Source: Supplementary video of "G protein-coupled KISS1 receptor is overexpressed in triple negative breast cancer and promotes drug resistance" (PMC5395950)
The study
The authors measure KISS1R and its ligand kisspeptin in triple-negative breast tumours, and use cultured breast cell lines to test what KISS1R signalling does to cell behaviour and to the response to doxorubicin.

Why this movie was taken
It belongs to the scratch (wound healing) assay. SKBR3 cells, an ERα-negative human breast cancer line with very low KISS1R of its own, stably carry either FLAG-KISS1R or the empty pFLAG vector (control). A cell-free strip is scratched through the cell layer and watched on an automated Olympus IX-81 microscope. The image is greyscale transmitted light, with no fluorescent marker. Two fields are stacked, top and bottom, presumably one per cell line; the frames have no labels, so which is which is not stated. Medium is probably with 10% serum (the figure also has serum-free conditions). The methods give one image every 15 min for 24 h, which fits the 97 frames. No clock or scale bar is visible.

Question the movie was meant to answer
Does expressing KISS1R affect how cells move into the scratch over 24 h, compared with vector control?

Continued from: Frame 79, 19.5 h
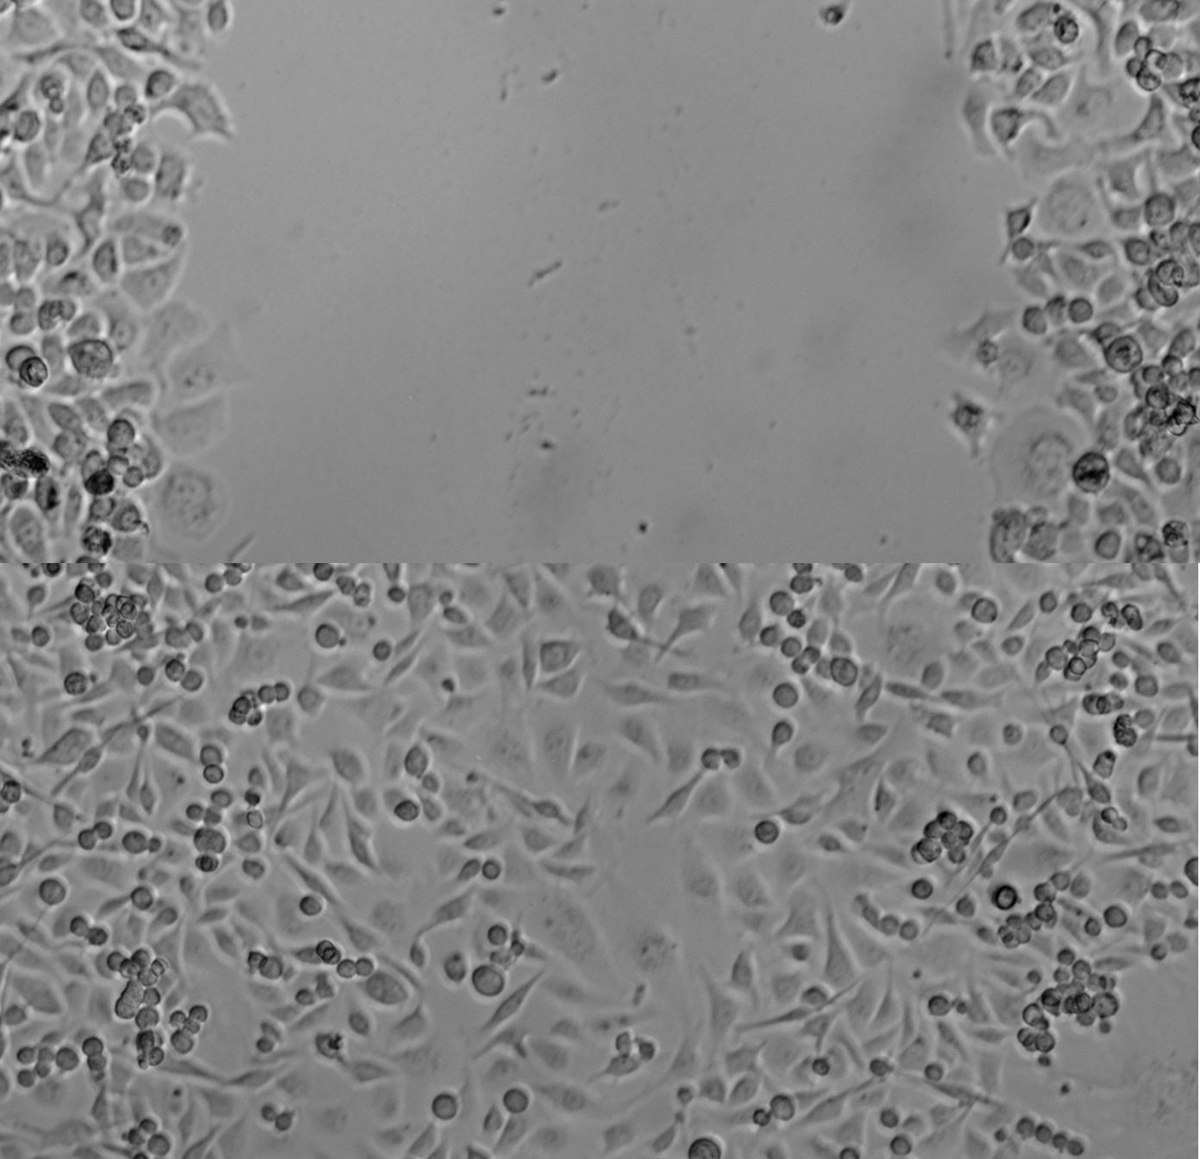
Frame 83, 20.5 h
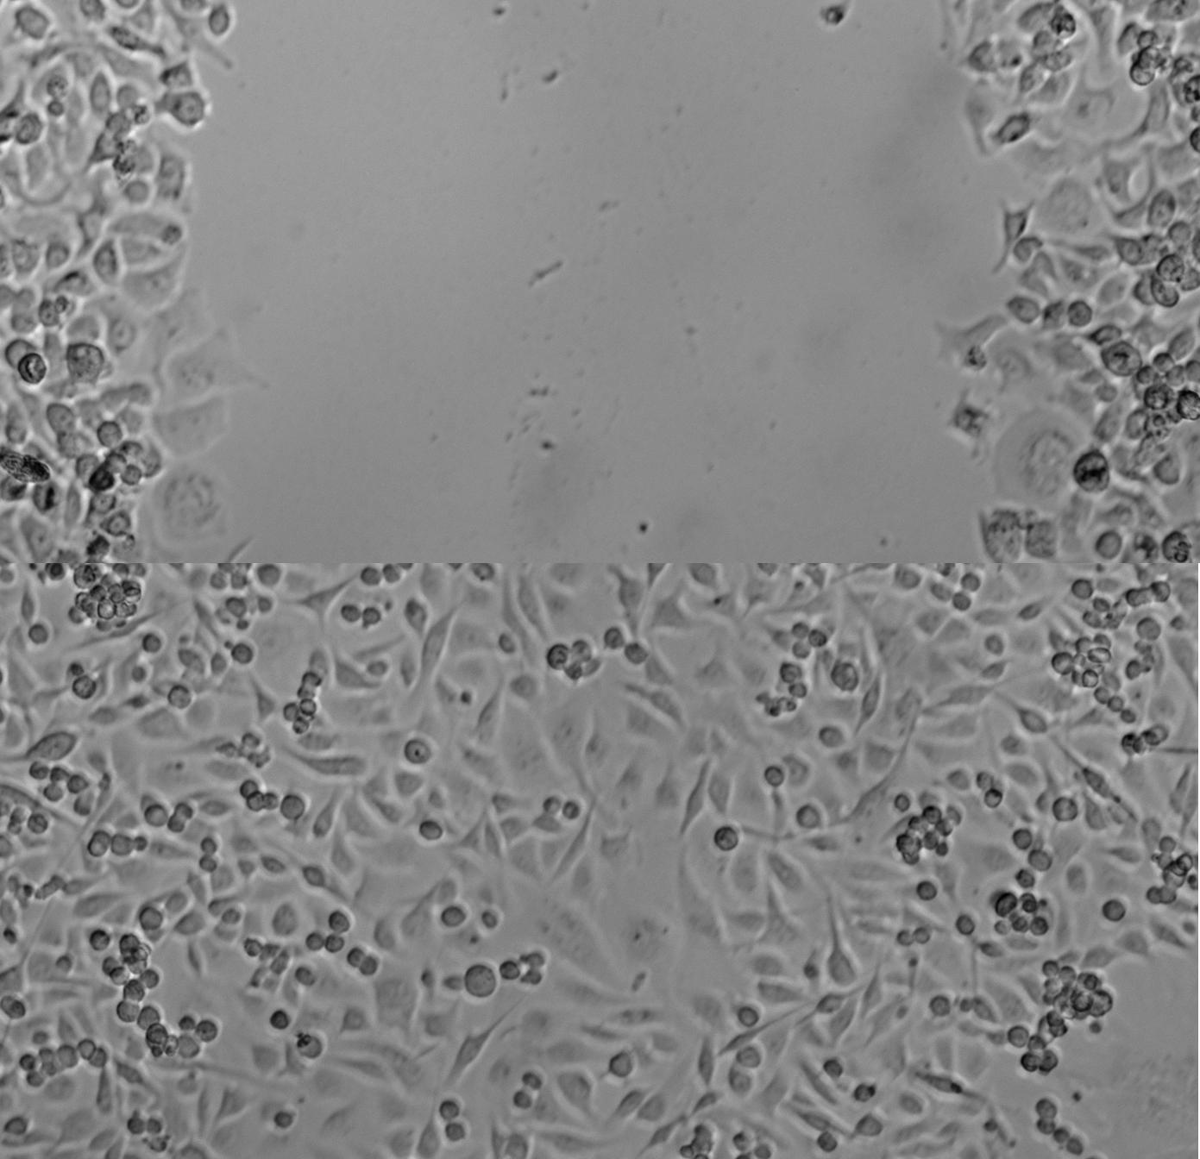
The lower line's gap is now nearly filled, and rounding and division stand out more than net advance. At the upper end of the former strip, a spread cell rounds by 19.8 h, stays round through 20.2 h and is a small cluster by 20.5 h. That timing fits mitosis: cytoskeletal remodelling and loosened focal adhesions round the cell, then cytokinesis splits it. A neighbour rounds by 20.0 h and may also have divided. Behind the left front, another flat cell rounds by 20.2 h, probably entering mitosis too. The large cell that rounded there at 18.5 h instead flattens again by 20.2 h without visibly splitting, so its rounding was reversible. Division can now help pack the strip, though earlier crawling had already brought the margins together. A spindle cell still lies beside the shrinking bare pocket. Where the pair at the meeting point lay at 20.0 h, two paler, flat cells lie side by side by 20.2 h, so the daughters have probably respread.

In the upper line, the pointed upper-left cell withdraws its lamella and becomes compact. On the right, an edge cell grows a sharp process and a left cell's tip extends slightly, but both margins hold.

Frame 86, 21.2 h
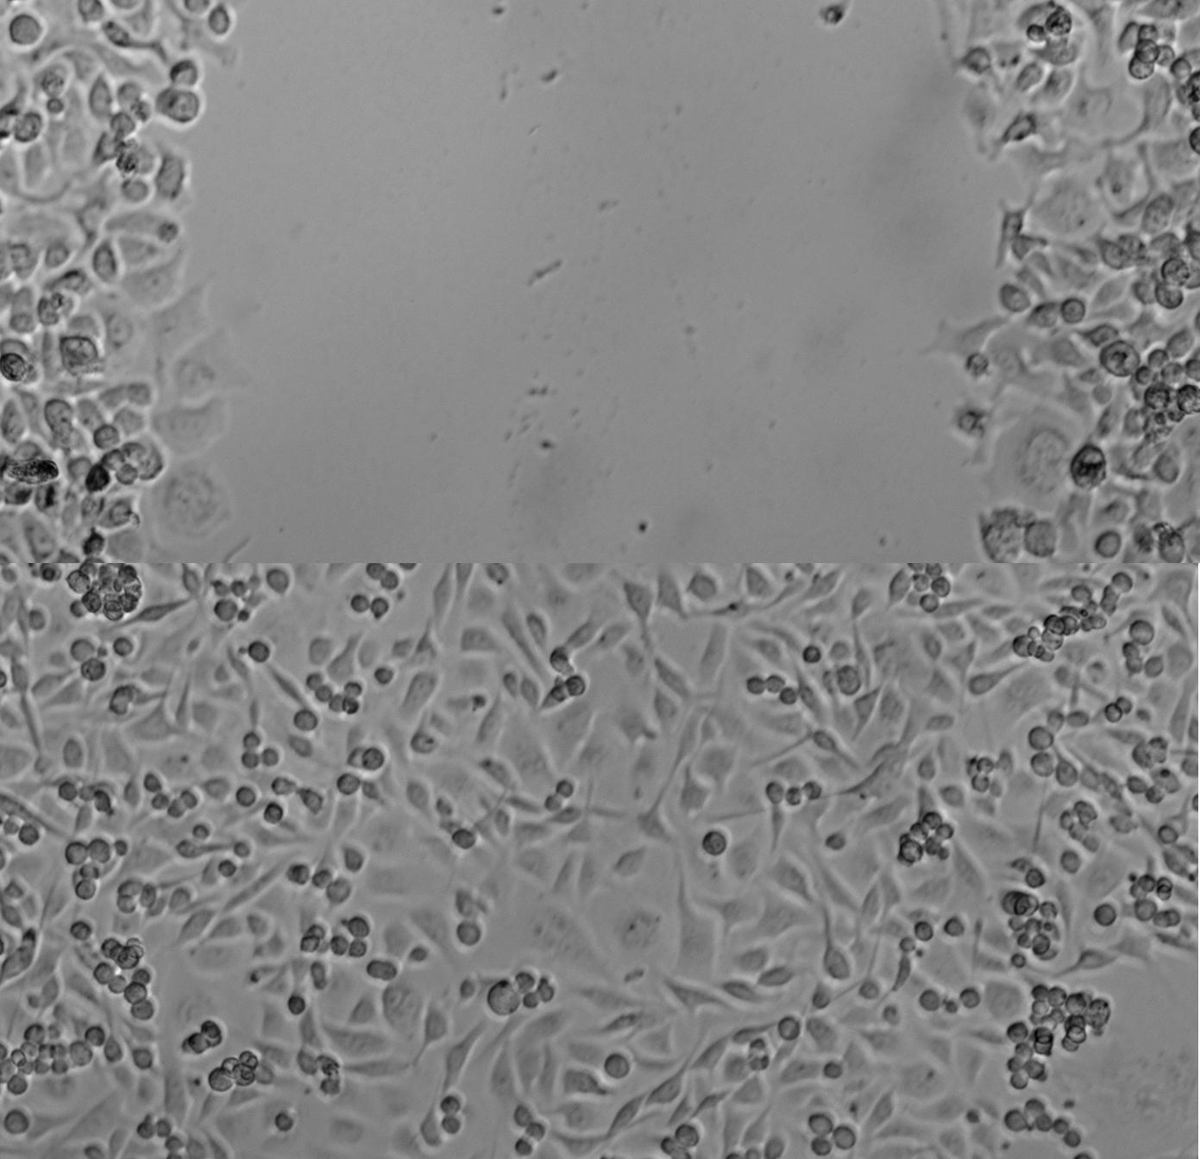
The lower line now mainly remodels a nearly closed strip, while loosely held cells behind its left margin keep reshuffling. A chain of rounded cells there holds together until 21.0 h, then splits into separate clusters by 21.2 h, beside a pale area that may be bare or covered by a very thin cell. Weak cell–cell adhesion plus pulling by spread neighbours could explain this; detachment or death of some dark cells is also possible.

Nearby, an elongated flat cell shortens by 20.8 h and probably becomes round by 21.2 h, from mitotic entry or lost grip. The cell that rounded by 20.2 h turns into a cluster by 21.2 h, about an hour later, which fits division.

Across the former gap, a cell acquires a star shape with several long processes, suggesting competing protrusions without one dominant front. The pocket I called bare appears at least partly covered by very flat cells with granular centres, so closure is further along than I implied.

In the upper line, the right-edge process shortens and a spiky neighbour becomes rounder; both margins still hold.

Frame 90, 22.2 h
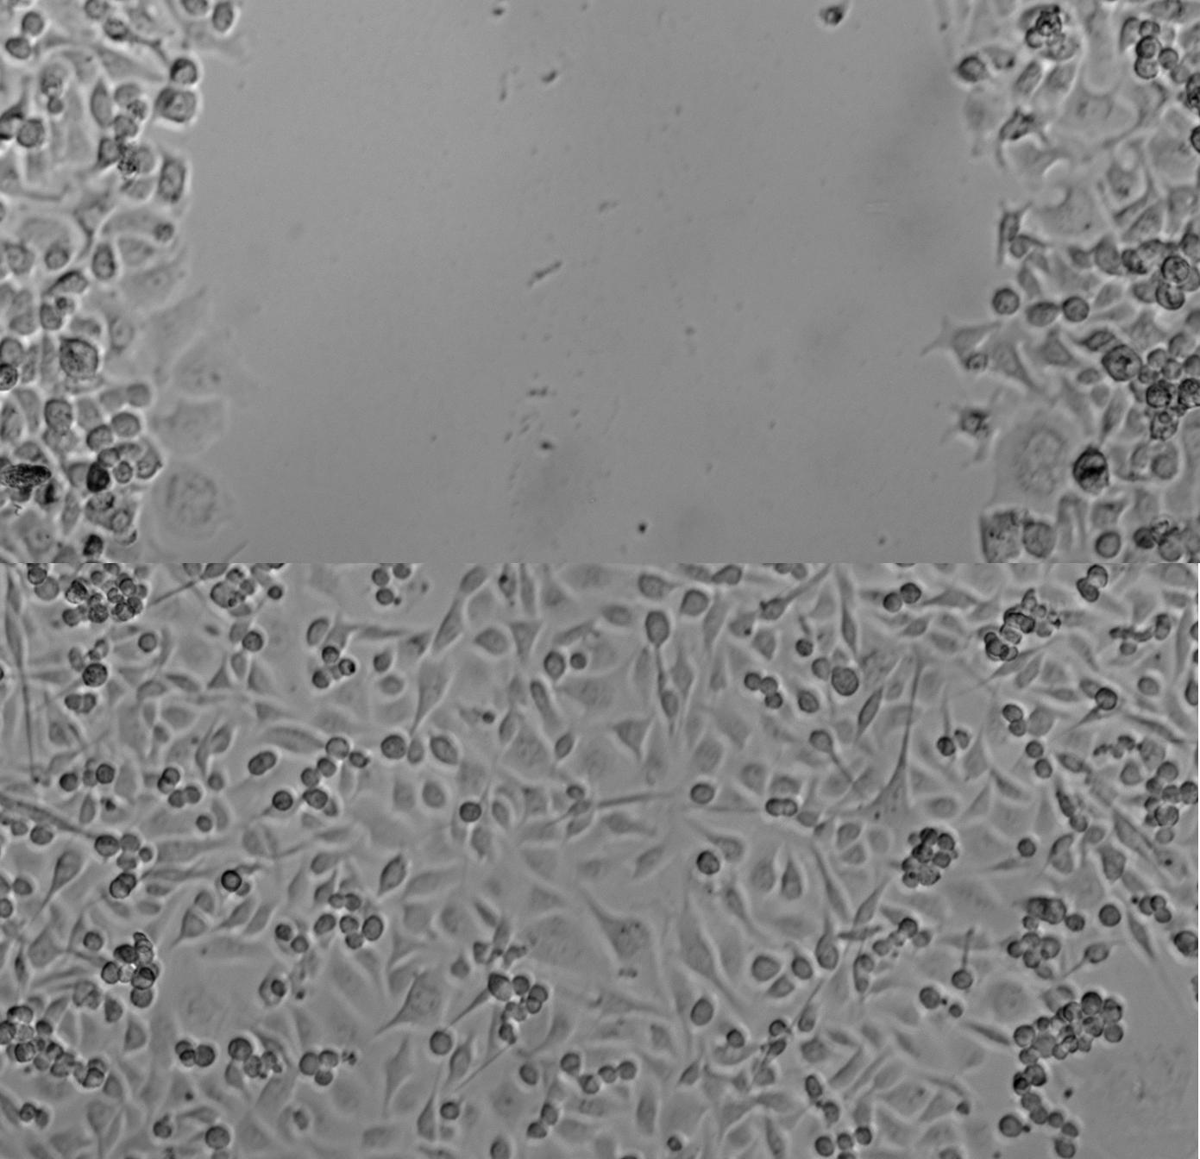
The lower line no longer has a gap to close, so its cells keep reshaping within the filled strip. A very flat cell I had partly counted as bare pocket pulls into a darker, angular shape by 22.2 h, and another toward the left draws into a pointed triangle by 21.8 h. Rising myosin tension on a few adhesion sites would explain both.

Just below, a large cell that had been a smooth ball since at least 19.5 h stays intact to 21.5 h, then is replaced by a granular, fragmented mass at 21.8–22.0 h and a cluster of small round bodies by 22.2 h. Daughters of earlier divisions here also looked granular and blebby at first, so late, perhaps faulty, cytokinesis and death fit about equally. Behind the former left front, separate rounded cells line up into a chain by 22.0 h, so these weak contacts form as readily as they break, perhaps aided by moving neighbours.

In the upper line, right-edge cells sprout several spikes and one neighbour becomes rounder, but neither margin advances: protrusion still lacks a dominant front or lasting grip.

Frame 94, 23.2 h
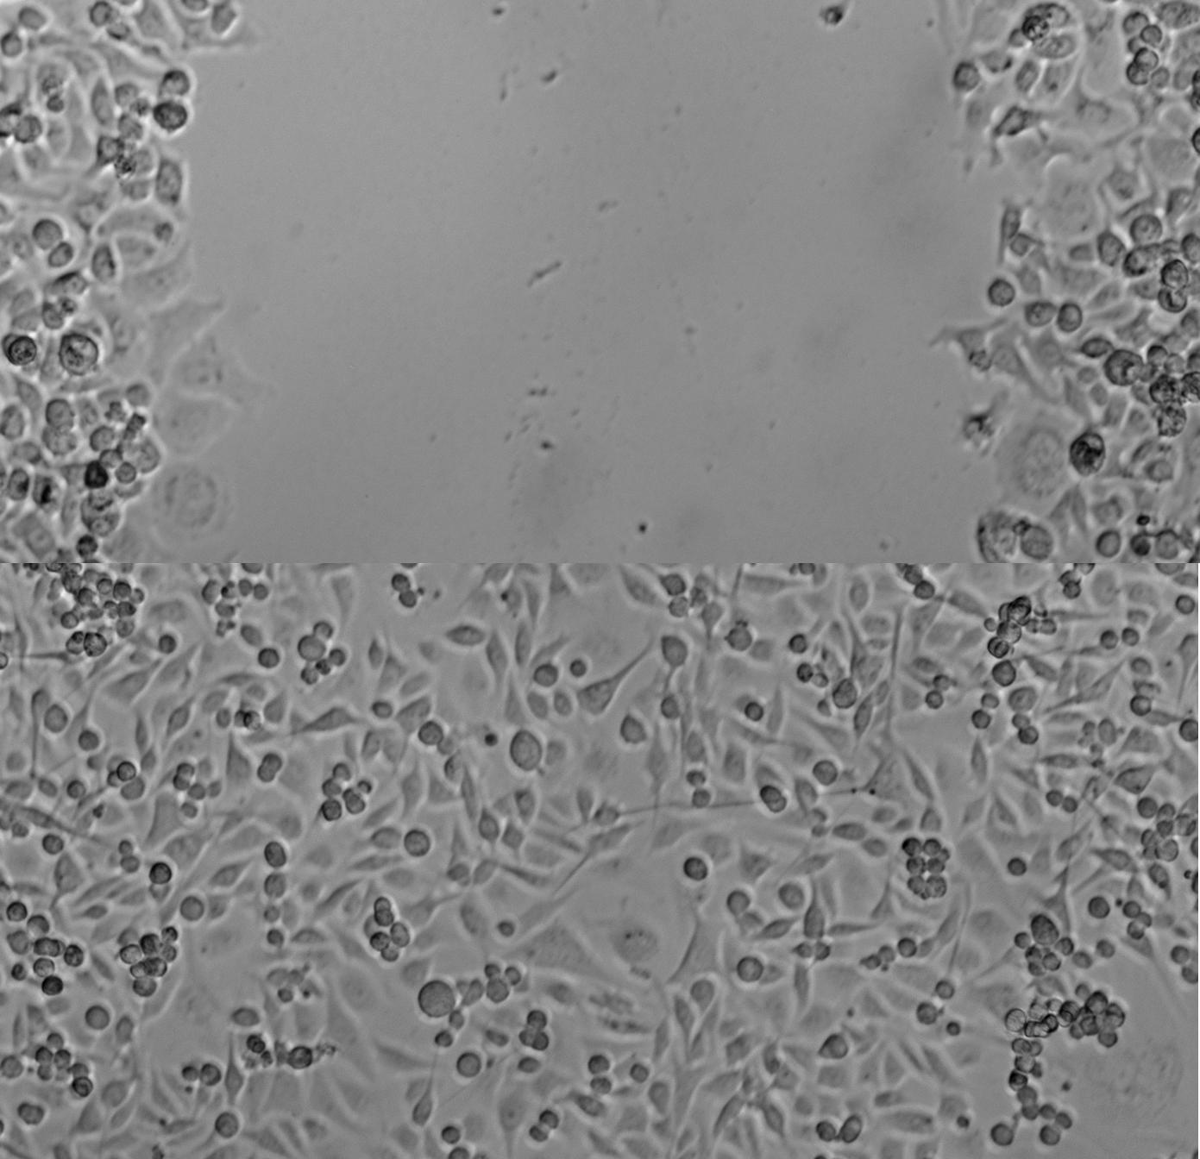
The lower line, its gap already filled, now shows rounding more clearly than migration. Behind the former left front, an unusually large spread cell draws into a teardrop by 22.5 h, keeps a tapering tail at 22.8 h, and is a smooth ball from 23.0 h. Rapid rounding with no fragments suggests mitotic entry, with adhesion loss and cortical myosin tension, though simple detachment remains possible. Its size hints at a polyploid cell, plausible in this aneuploid line. A second large round cell stands out higher up by 23.2 h. Neither has visibly divided.

The flat cell that had become angular at 22.2 h is broad and pale again around its granular centre, so that contraction was reversible. Small rounded cells nearby line up into a new chain by 23.2 h, again showing fluid contacts.

In the upper line, a flat left-edge cell pushes out pointed corners by 23.0 h, while some neighbours round up. Its protrusion is modest, and the wide gap remains open, so the contrast in motility between the lines persists.

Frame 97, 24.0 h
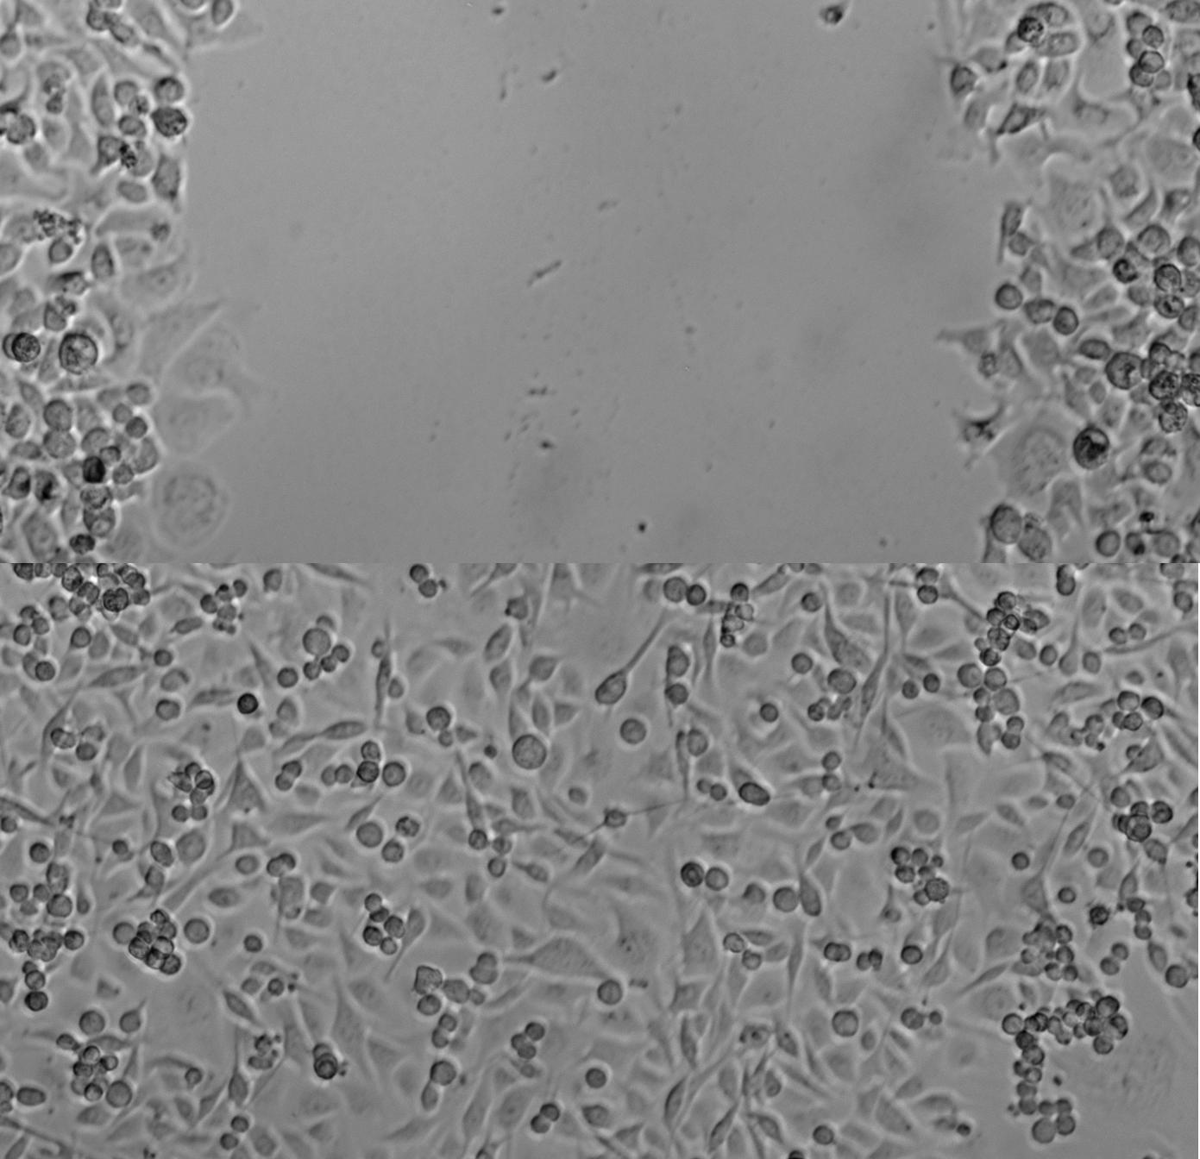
The lower line ends the assay with its gap filled and cells still cycling within it. The unusually large ball behind the former left front stays smooth to 23.8 h, then is replaced by 24.0 h by an angular cell beside smaller round ones. About an hour of rounding favours mitosis, perhaps with unequal or multipolar cytokinesis, but crowded neighbours and collapse remain alternatives. Another round cell above it becomes two smaller bodies, more clearly suggesting division. The second large ball stays intact.

In the upper line, a smooth round cell behind the left margin, compact since about 22.8 h, becomes a blebbed cluster of several lobes by 24.0 h. Earlier daughters in this line looked just like this when they split, so division is likelier than apoptosis. A spiky right-edge cell spreads slightly, yet both margins hold.

Over 24 h, early crawling closed one gap while the other line protruded and divided repeatedly with little net advance. If the lower line carries KISS1R, as seems probable, the receptor promotes motility. Its signalling route is untested here, and unlabelled single fields cannot prove identity or exclude differences in density or attachment.

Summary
Crawling depends on Rac-driven actin protrusion, integrin grip, myosin traction and rear release. These mechanisms are inferred here, because nothing is labelled. The lower line linked these steps often enough to fill its gap. Its cells flattened and both margins started inward by 2.2 h. By 4–6 h the front had broken into single crawlers, and by 8.8 h the strip was a little under half its starting width. Leaders were temporary: one slipped back by 10.0 h, and others polarised to replace it through 15.0 h, when under a fifth of the strip remained. The margins met piecemeal from about 17.5 h, and the strip was nearly filled by 19.5–20.5 h. After that, rounding and probable divisions dominated, perhaps with some deaths. Because most closure came within 15 h, alongside visible displacement of individual cells, crawling probably did most of the work, with division adding cells. The upper line also protruded and divided: cells at or behind its left margin split at 5.2, 5.5, 12.5, 14.0 and 16.2 h, and some daughters were seen to flatten again. Yet its bare area shrank only by about a tenth in 24 h, suggesting that its protrusions rarely gained lasting traction or release from neighbours.

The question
The movie answers this partly. It shows a large difference between the lines: at 0.0 h both gaps are wide, at 8.8 and 15.0 h only the lower one has narrowed strongly, and by 24.0 h it is filled while the upper remains wide. Individual crawling between these times points to motility as the main cause; the upper line shows that division alone does not close a gap. If the lower line carries KISS1R, as seems probable given the mesenchymal-like, invasive shift reported for KISS1R-overexpressing SKBR3 cells (PMC7005685), the receptor strongly promotes movement into the scratch. However, the fields are unlabelled, so using the faster closure to identify KISS1R would be circular. One field per line also cannot exclude clonal, density or attachment differences, and the movie does not test receptor signalling.

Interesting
1. Lower-line cells switch between rounded and crawling states; examples at 6.0 and 16.0 h became teardrop-shaped crawlers, and a large cell that rounded at 18.5 h flattened again by 20.2 h without visibly dividing. This could mean fast adhesion turnover that aids dispersal. I am confident of the switching but not its cause. Paxillin and membrane reporters, a cell-cycle reporter and integrin or ROCK perturbation would separate weak attachment from mitosis.

2. The lines already differ at 0.0 h: lower cells are smaller, looser and often spindle-shaped. This could be a mesenchymal-like shift, but clonal drift or mixed-up cultures would look similar. The difference is clear, its origin is not. STR profiling, several independent clones, E-cadherin and vimentin staining, and inducible KISS1R with knockdown would test it.

3. A giant flat cell on the upper right margin stays almost in place throughout, while a giant lower-line cell drives a crescent lamella forward around 14.0 h. Spreading alone therefore does not ensure migration, and stable adhesions may anchor the upper cell. I am moderately sure, with only two cells. DNA-content measurement, vinculin imaging and traction-force microscopy would test the roles of ploidy and adhesion.

